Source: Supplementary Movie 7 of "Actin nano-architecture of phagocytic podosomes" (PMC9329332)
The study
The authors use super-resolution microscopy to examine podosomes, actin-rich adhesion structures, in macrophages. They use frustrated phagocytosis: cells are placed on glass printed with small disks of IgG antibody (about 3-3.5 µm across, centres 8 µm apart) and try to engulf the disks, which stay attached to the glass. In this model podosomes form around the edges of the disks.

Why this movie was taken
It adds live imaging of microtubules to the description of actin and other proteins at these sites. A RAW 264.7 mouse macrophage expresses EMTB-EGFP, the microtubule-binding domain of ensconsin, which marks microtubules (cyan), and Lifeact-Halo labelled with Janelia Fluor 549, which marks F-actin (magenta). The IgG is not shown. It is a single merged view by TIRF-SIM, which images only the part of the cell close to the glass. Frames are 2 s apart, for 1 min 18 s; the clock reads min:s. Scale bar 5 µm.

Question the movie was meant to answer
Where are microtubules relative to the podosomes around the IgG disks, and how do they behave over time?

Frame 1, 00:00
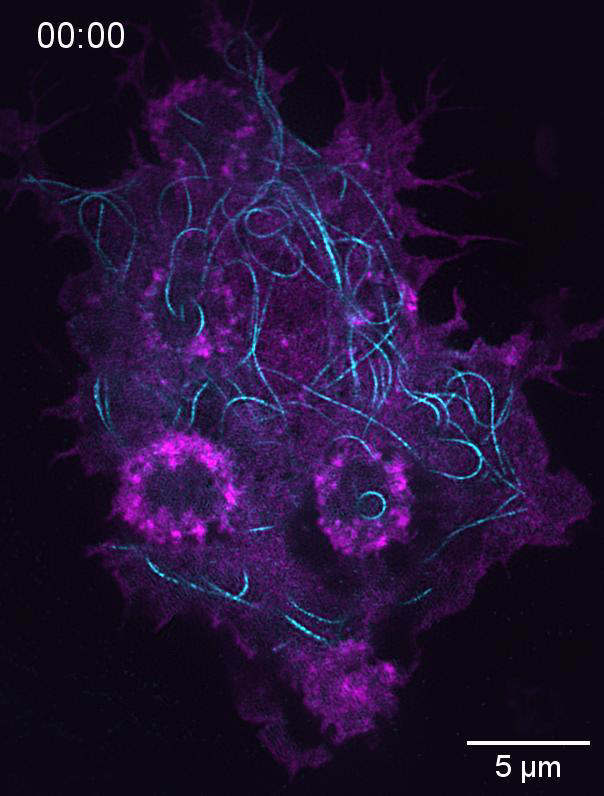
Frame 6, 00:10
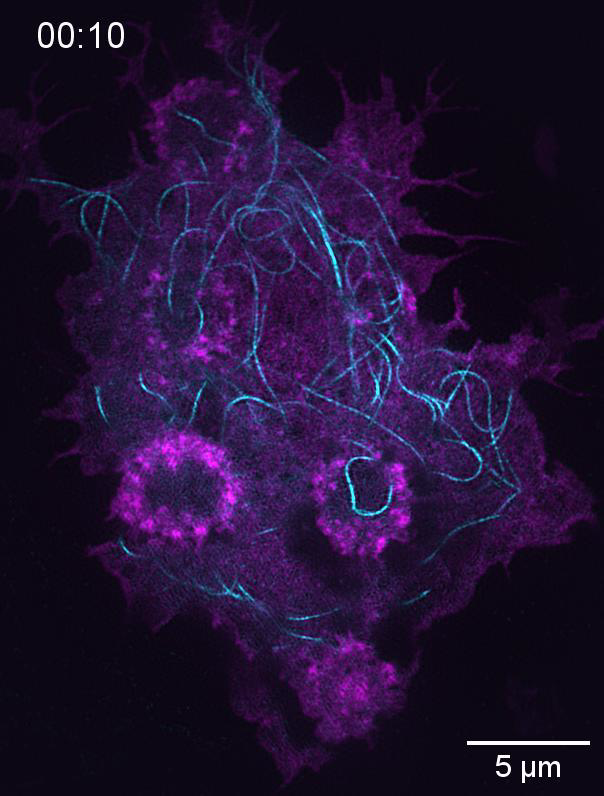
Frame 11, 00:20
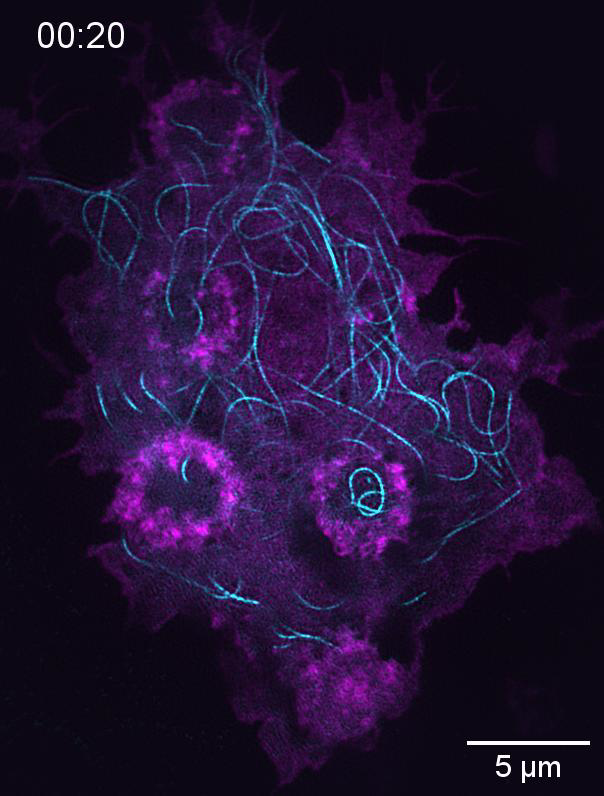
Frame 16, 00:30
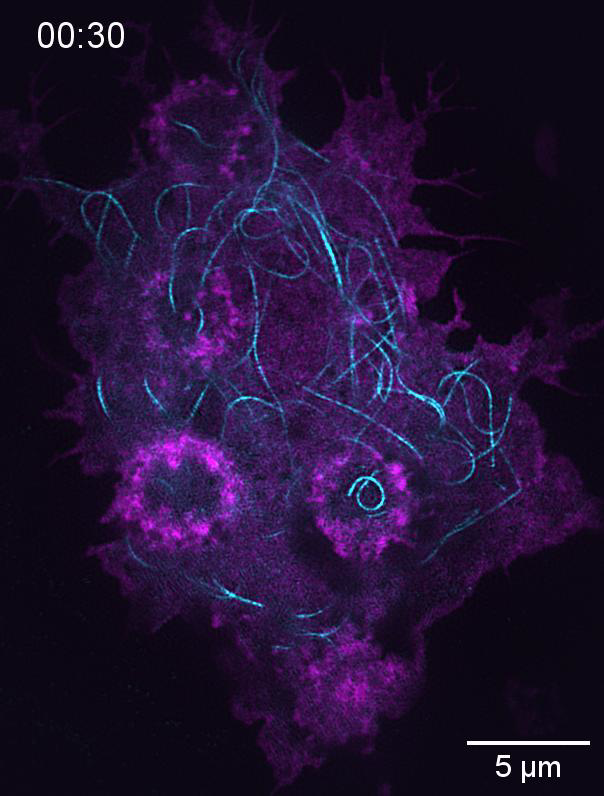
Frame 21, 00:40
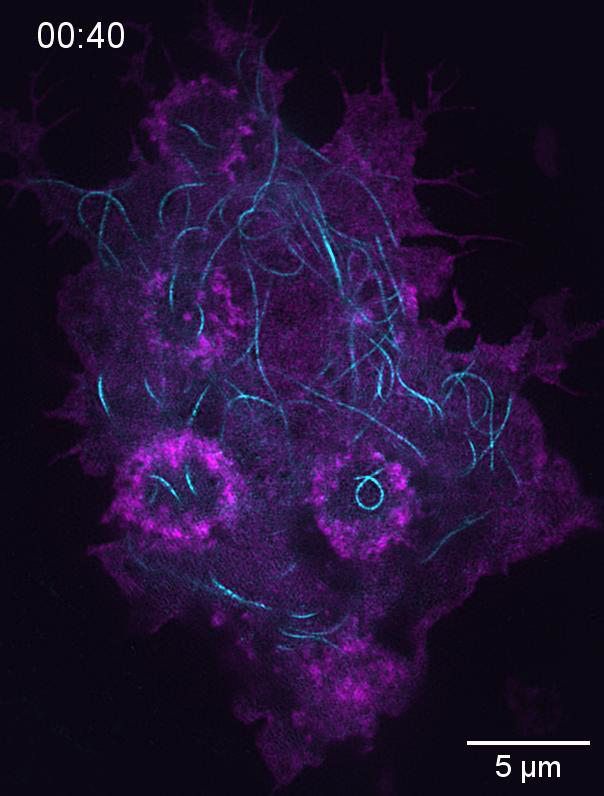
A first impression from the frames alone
A lasting actin focus where microtubules converge lies where the IgG grid predicts another disk. Seen: a Lifeact spot sits at a crossing of several microtubules from first frame to last, with scattered actin puncta toward the nearby cell edge. The notes do not describe it. The two dense rings, the patchier ring, the uppermost ring and the compact actin patch fit a grid with roughly 7-8 µm spacing, close to the stated 8 µm. Extending that grid puts a further disk at about this spot. Inference: this may be an engaged disk with an incomplete podosome belt, a central actin focus and dense microtubule coverage, which would make it a different state from the dense rings. Alternatives are a chance crossing over an unrelated podosome, or an actin-associated organising centre near the membrane; centrosomes are known to nucleate actin. IgG is not shown, so the disk is only predicted.

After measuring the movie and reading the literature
Actin spot marks a likely hidden antibody disk
In one macrophage, an actin spot lies almost exactly where the printed antibody grid predicts another disk, and this one site, with a broken podosome ring, is crossed by microtubules as freely as ordinary cell areas while four fuller rings are rarely crossed.

No IgG, podosome or centrosome marker is shown, so what follows locates a structure rather than proving its identity. It concerns one site in one cell.

Macrophages on printed IgG disks build a belt of podosomes round each disk. The first reader saw an actin spot under crossing microtubules and guessed at another disk. The spot is real: a pair of compact foci in 40 of 40 frames, though contrast falls from 2.29 to 1.63. Other bright microtubule points show no such actin peak.

A square lattice fitted to four clear rings predicts a site 0.15 and 0.48 µm from the two foci, a match found at 0.7-1.7% of comparable positions. Half of a ring is there: 8 of 16 sectors, against at most 6 in 300 control positions. A hidden, engaged disk is the best reading, although a free fit gave a smaller, off-centre ring.

A central focus is occasional, not unique. The patchy ring gains one during the movie, the lower site has a central patch, and three other clear rings have none. Movie 2's ring has one transiently; Movie 8 shows none clearly in six rings. Source Figs 1g and 8d show such spots without comment. Microtubules do not converge specially on the focus: three or four pass, as at other crossings.

The authors proposed that podosome belts form a barrier because trapped microtubules do not escape. I compared crossings at the rim with those farther out. Four fuller rings give 7 against 61, or 0.11. This site gives 24 against 35, or 0.69, equal to 0.64 at 108 microtubule-rich positions off the disks, which weakens the idea that crowding alone explains it. The contrast holds at a higher threshold but blurs at a low, noisy one. Two results go against a simple gap explanation: crossings here do not prefer low-actin parts of the rim (P = 0.27), and other belt-poor sites give low or middling ratios from few counts. So low crossing at fuller belts is seen; that gaps let microtubules through is untested.

The nearest work is the source paper. Mutual exclusion of microtubules and dense actin in macrophages is also known. What remains is one grid-located, broken site that behaves like ordinary cell area: a new case of a known kind. EMTB with IgG imaged over many disks, scoring crossings against belt completeness, would settle it.

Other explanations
1. Chance crossing over an unrelated podosome, about 0.08. Against: grid coincidence of 1-2% plus half a ring.
2. Actin-associated centrosome or organising centre, about 0.07. For: several microtubules pass close, one seems to end there, with diffuse EMTB haze. Against: no more crossings than elsewhere, no aster, actin fades while microtubules stay. Not excluded without a marker.
3. EMTB bleed-through or SIM ripple, under 0.03. Against: other crossings give no compact red peak.
4. Microtubules and focus are causally linked, about 0.1 in addition to the main reading. For: the neighbouring new focus forms near a microtubule. Against: the lower patch has almost no microtubules, and the disk with a trapped microtubule has no focus.
5. For the crossings: local crowding, not an open belt. Now weakened, because microtubule-rich off-disk positions have the same ratio (0.64) and this site is not above it, while fuller rings fall below it. But crossings at this site do not prefer low-actin parts of the rim (mean percentile 0.46 against 0.50 by rotation, P = 0.27), so passage through the gaps is not shown. It may simply be that microtubules run above a weakly engaged disk.

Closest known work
Nearest: PMC9329332 (source; passages and figures opened): same assay, microtubule barrier at podosome rings, unremarked central actin spots. What is left as new: the grid-located broken site, and rim crossing there at the off-disk level against 0.11 at four fuller rings.
PMC9560619 (opened, passages): models podosome rosettes on IgG disks; no microtubules in the passages read.
PMC13142426 (opened, passages): basal podosomes, then actin teeth and a ring on beads; a central focus could correspond to basal podosomes.
PMC9866147 (opened, passages): microtubules and accumulated F-actin are mutually exclusive in macrophages; same principle, no printed disks.
PMC12111861 (opened, passages): actin waves partition the membrane in frustrated phagocytosis.
PMC6425032 (opened, passages): frustrated phagocytosis on uniform IgG.
PMC4802043 (search opening only): centrosomal actin in lymphocytes, basis for rival 2.

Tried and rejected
Bleed-through: rejected. Free ring fit at the site gave an off-centre ring, radius 24 px at (388,311), which went against the lattice radius; I consider it unreliable with half a ring. Special convergence: not found. Unusual microtubule density: 41.9 against control 95th percentile 40.3, but the trapped-microtubule disk has 40.6. Crossings at belt gaps: not found at this site (P = 0.27); the patchy ring gave P = 0.046 from only 2 counts.
Threshold check: at the lowest threshold noise raises the fuller rings to 0.27-0.63 against 0.72 here and 0.61 off-disk, so the left ring (12/19) is then not distinct; at the highest, fuller rings are 0-0.14 and this site 0.59.
Automatic tracking in Movie 2 wandered among noise peaks outside frames about 36-57.

